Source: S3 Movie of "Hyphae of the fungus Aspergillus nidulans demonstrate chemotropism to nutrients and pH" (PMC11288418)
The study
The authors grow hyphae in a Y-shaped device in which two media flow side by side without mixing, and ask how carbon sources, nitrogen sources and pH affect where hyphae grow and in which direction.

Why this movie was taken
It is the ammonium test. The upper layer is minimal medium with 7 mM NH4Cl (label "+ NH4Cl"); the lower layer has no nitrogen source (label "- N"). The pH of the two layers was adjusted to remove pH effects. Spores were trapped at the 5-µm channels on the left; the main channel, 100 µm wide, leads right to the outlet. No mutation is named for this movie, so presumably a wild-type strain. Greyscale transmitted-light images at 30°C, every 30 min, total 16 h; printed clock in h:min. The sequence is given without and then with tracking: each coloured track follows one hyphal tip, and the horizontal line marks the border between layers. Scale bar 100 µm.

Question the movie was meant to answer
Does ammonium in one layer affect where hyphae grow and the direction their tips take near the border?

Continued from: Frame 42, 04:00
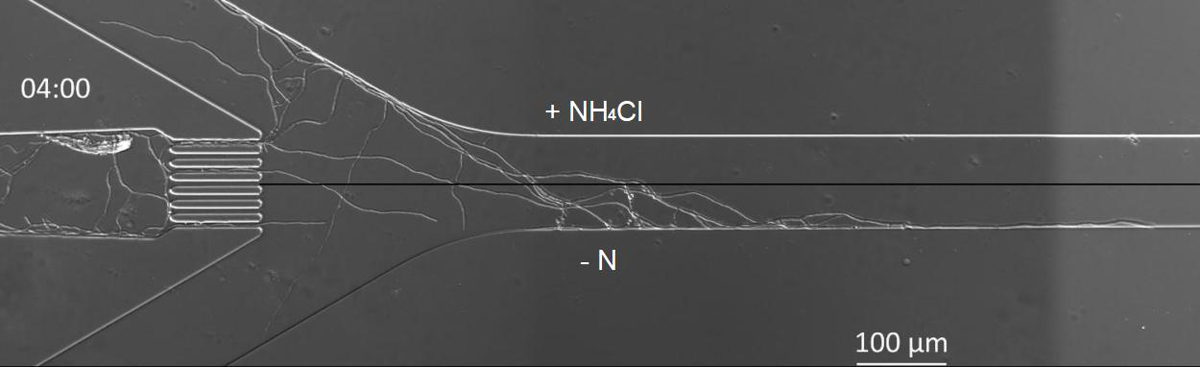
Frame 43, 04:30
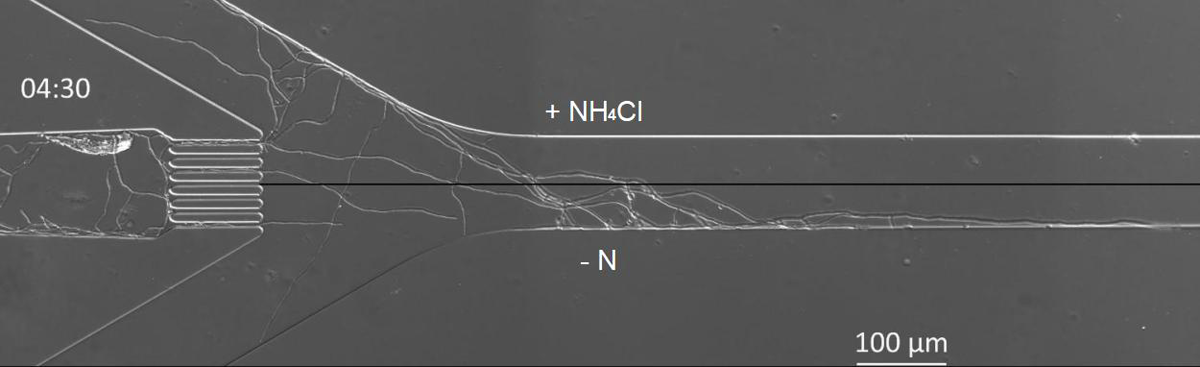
The leader still extends at its tip while a longer stretch of its finished tube peels off the nitrogen-free wall. Its apex is blurred against the wall but lies roughly 25 µm farther on, near the usual 0.9 µm/min, so nitrogen shortage is not yet slowing wall building. The bend behind the apex keeps its place and flattens slightly, while farther back about 150 µm of tube that lay flat at 04:00 now stands off by up to about 8-10 µm.

A side branch that now bridges the gap probably pushed its parent up as its tip grew against the wall, as may have happened at 02:00. Such a shallow arc needs only a micron or so of extra length, so slight resistance at the advancing tip could also buckle it, and flow could lift it. The arc remains about 35 µm short of the border, so it is no approach to ammonium.

The upper-channel and lowest-channel tips each add about 20 µm, and the upstream tip in ammonium about 15 µm. Neither nitrogen-free tip turns toward ammonium. Beside the suspected burst branch a new branch grows from the same parent, which fits a parent sealed off and still active.

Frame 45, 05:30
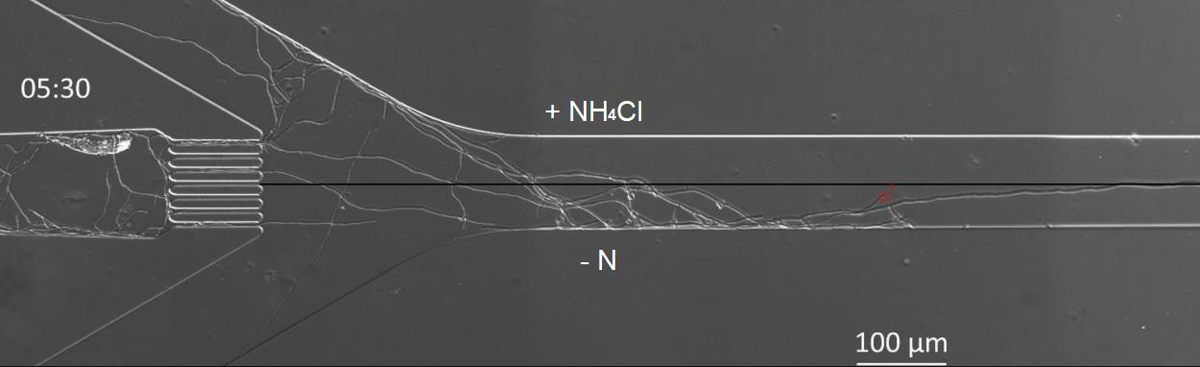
The leader's finished tube swings off the nitrogen-free wall until it lies along the marked border, so it is displaced rather than steering. It stands about 35 µm off the wall at 05:00 and about 46 µm at 05:30, touching the line far downstream. Laminar flow alone should not carry it across streamlines. A side branch reaching the wall has lengthened as the gap beneath its parent grew from about 11 µm at 04:30 to 23 µm, while tube a few tens of microns behind it has stayed put since 05:00. The branch therefore probably lifts the tube like a prop, swinging the long free end outward while flow holds it roughly parallel. The displaced tube may now absorb ammonium diffusing across the interface.

The first tracked tip, just behind that prop, gains about 17 µm obliquely toward ammonium and stops about 13 µm short of the border. Its base has hardly moved since 05:00, so this is mostly growth.

The lowest-channel tip adds about 19 µm per half hour without nitrogen, while the upstream tip in ammonium adds about 15 µm. A new branch appears in the spore chamber.

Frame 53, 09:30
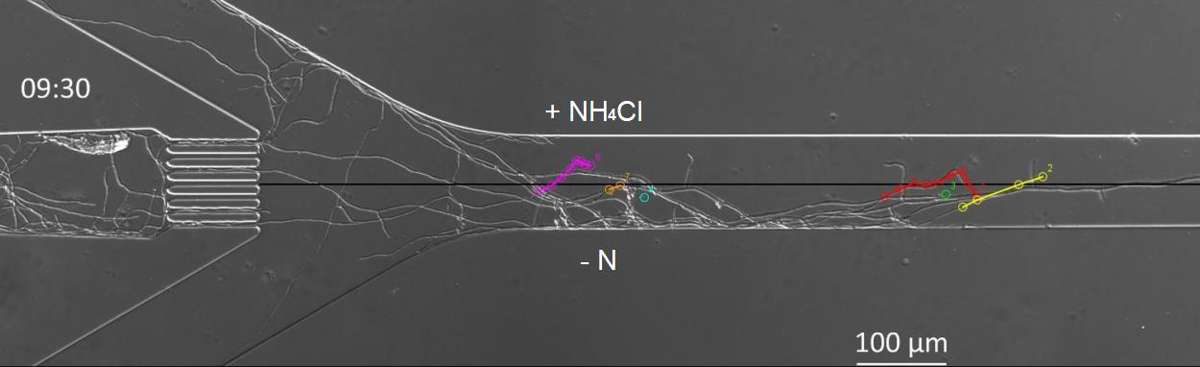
The colony sends new tips across the marked border, but the tracks show that crossing it doesn't commit a tip to ammonium. The first tracked tip reaches the line around 06:30-07:00, runs along it, gets about 15 µm beyond it by 08:30, then turns sharply; by 09:30 its visible apex has just returned to the line, a little behind its marker. The tube before the bend keeps its place, so the secretion site itself reoriented. A branch at the mesh crosses after 06:00, climbs to about 27 µm beyond the line by about 08:00, then turns along the channel. Of the untracked branches, one from the leader turns upstream and one on the mesh hooks over and stops by 09:00. This weakens the attraction I considered at 09:30 in the first pass.

A follower's track advances about 18, 49 and 28 µm per half hour and ends just over the border. The long step probably joins two hyphae: a thin tip is lost where it meets the leader, while another already running along the leader at roughly 20 µm per half hour emerges above it.

In the spore chamber, fresh hyphae add about 24-28 µm per half hour toward the channels, and another tip lengthens upstream into the nitrogen-free arm.

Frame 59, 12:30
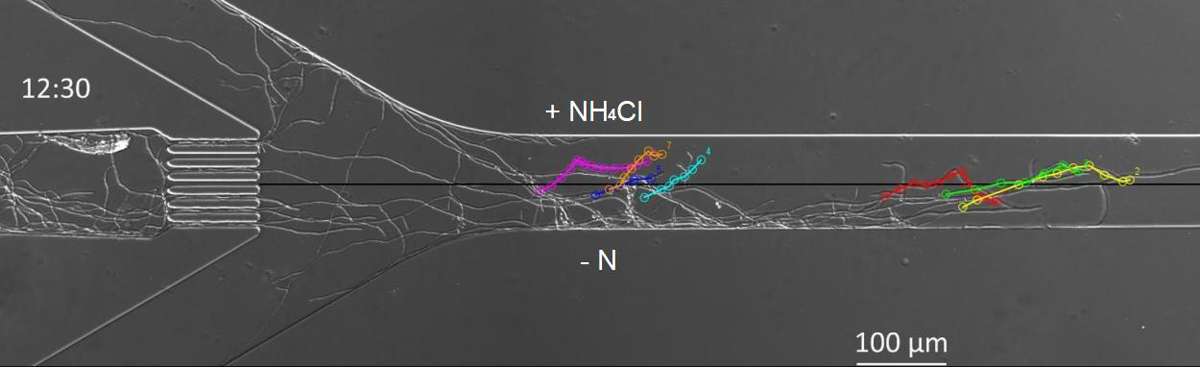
Branches from the mesh now carry growth into the ammonium half, but the tips mostly turn along the channel instead of climbing on to its far wall. One rises at 9-14 µm per half hour to about 36 µm beyond the border by 11:30, then turns downstream and slows. The earlier crosser runs parallel to the border about 24 µm inside ammonium, gaining only 10 µm or so per half hour. A newer tip crosses by 12:00 and levels almost at once. Only one, crossing around 10:30-11:00, is still climbing. Three untracked branches already inside ammonium, one on the mesh and two on the leader, have scarcely lengthened since about 10:00, so ammonium at the apex does not by itself keep a tip growing. Flow could align the turning tips, and mutual avoidance of hyphae within a mycelium, known in other fungi [PMC2728830], could explain the initial headings without ammonium attraction.

Beside the leader, the follower peaks about 20 µm beyond the border, then turns back to the line by 12:00. A second tip tracks its path closely at about 25 µm per half hour, confirming the suspected companion; contact probably guides it. It outpaces the mesh branches in ammonium, so local supply isn't setting rate.

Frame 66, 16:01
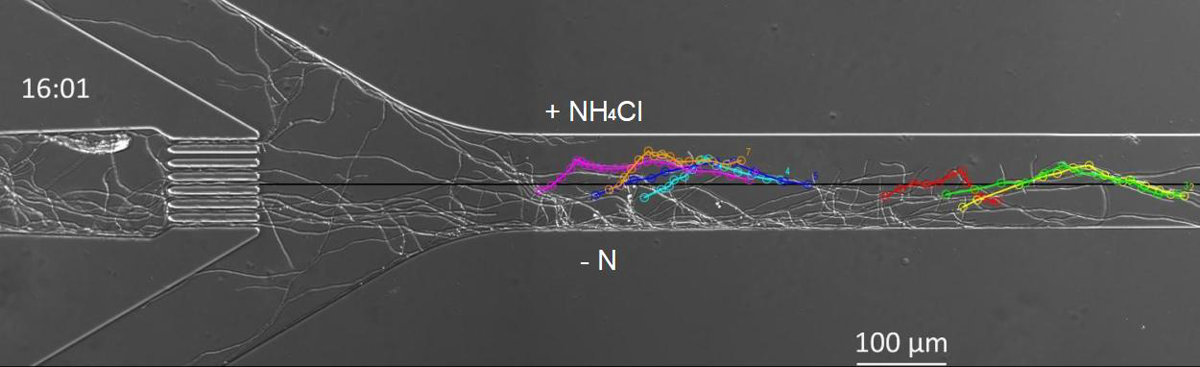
The last climbing tip abandons its course toward the ammonium source, so the tracks end without sustained attraction. It levels about 27 µm beyond the border around 13:00, turns by 13:30, and slopes back at 10-17 µm per half hour to about 4 µm from the line. Two neighbours converge on the same descending path, and the faster (about 25-30 µm per half hour) reaches the border; its visible tip runs about one half-hour step ahead of its marker and crosses by 15:31. Contact along neighbouring hyphae or flow probably guides this shared path. Only one tracked tip in this group stays well inside ammonium, and it is the slowest, at about 12 µm per half hour, so richer medium does not predict speed.

Farther downstream, both bundled tips leave ammonium; their markers stop about 12 µm inside nitrogen-free medium, while the visible hyphae of the bundle, at least three, reach about 12-25 µm in. Meanwhile new branches still rise across the border and hyphae spread in the nitrogen-free arm. Ammonium thus appears to steer tips weakly, if at all, with internal supply or reserves probably sustaining growth on both sides.

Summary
*Aspergillus nidulans* hyphae elongate only at their tips, where secretory vesicles deliver wall-building material. Branching adds new tips, and older compartments can feed them through septal pores. At the start, most hyphae occupied the ammonium-fed arm, yet several had already crossed into the nitrogen-free half of the main channel. From 00:30 to 04:30 the leader extended along the nitrogen-free wall at about 0.9 µm/min, while a tip growing upstream in ammonium was slower. Between 04:30 and 05:30 the leader's finished tube swung to the border, probably propped by a side branch with flow holding it parallel, so this was displacement rather than steering. From about 06:00, branches crossed into the ammonium half, but most then turned along the channel or back toward the border, and three stopped growing there by about 10:00. By 16:01 hyphae occupied both halves of the main channel, covering about two and a half times as much of the nitrogen-free half, and had spread into the nitrogen-free arm. Nitrogen absorbed farther back, or internal reserves, probably sustained this growth.

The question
The movie answers partly. For direction, it shows no strong or sustained response: tips kept their headings near the border (00:30-04:00), and the tracks at 16:01 show tips entering ammonium, levelling, then mostly descending. Only one tracked tip near the mesh stayed well inside ammonium, and it was slow. For location, ammonium neither confined growth nor was required at each tip, as 04:00 and 16:01 show. By contrast, the companion glucose movie ends with about twice as much hyphal cover in the glucose half as in the half without, while the nitrate movie, like this one, ends denser on the nitrogen-free side. The early bias toward the nitrogen-free half was inherited from hyphae that crossed before recording, so it is not repulsion. A weak effect remains possible, because flow, contact, reserves and diffusion across the border are not separated, and no run with matched layers is shown.

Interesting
1. Tips grew steadily without external nitrogen, the leader about 520 µm beyond its parents' border crossing by 03:00. This could mean long-distance nitrogen transport or large reserves; in *A. niger*, apical compartments that survived being cut off kept their rate even when nitrogen was limiting [PMC5519613]. I am confident of the growth, unsure of the source. Supply ¹⁵N-ammonium and image tips by NanoSIMS, or sever the leader from its parents.

2. A side branch touching the wall may have levered the leader away (04:30-05:30), and a smaller bow at 02:00 also had a branch bridging it, so branches could reposition finished hyphae and their access to nutrients. I am fairly sure the movement was passive, moderately sure of the prop. Cut the branch by laser, vary flow and image every minute.

3. Tips followed shared paths: a pair near mid-channel bundled by 12:30 and the bundle separated by 15:01, and three tips farther back converged late on one descending route. An upper-channel tip also bent at 01:00 where it met another hypha. Contact guidance is plausible, but flow could align them too. Confidence is low to moderate. Compare lone and paired hyphae in uniform medium with flow on and off, and add artificial ridges.

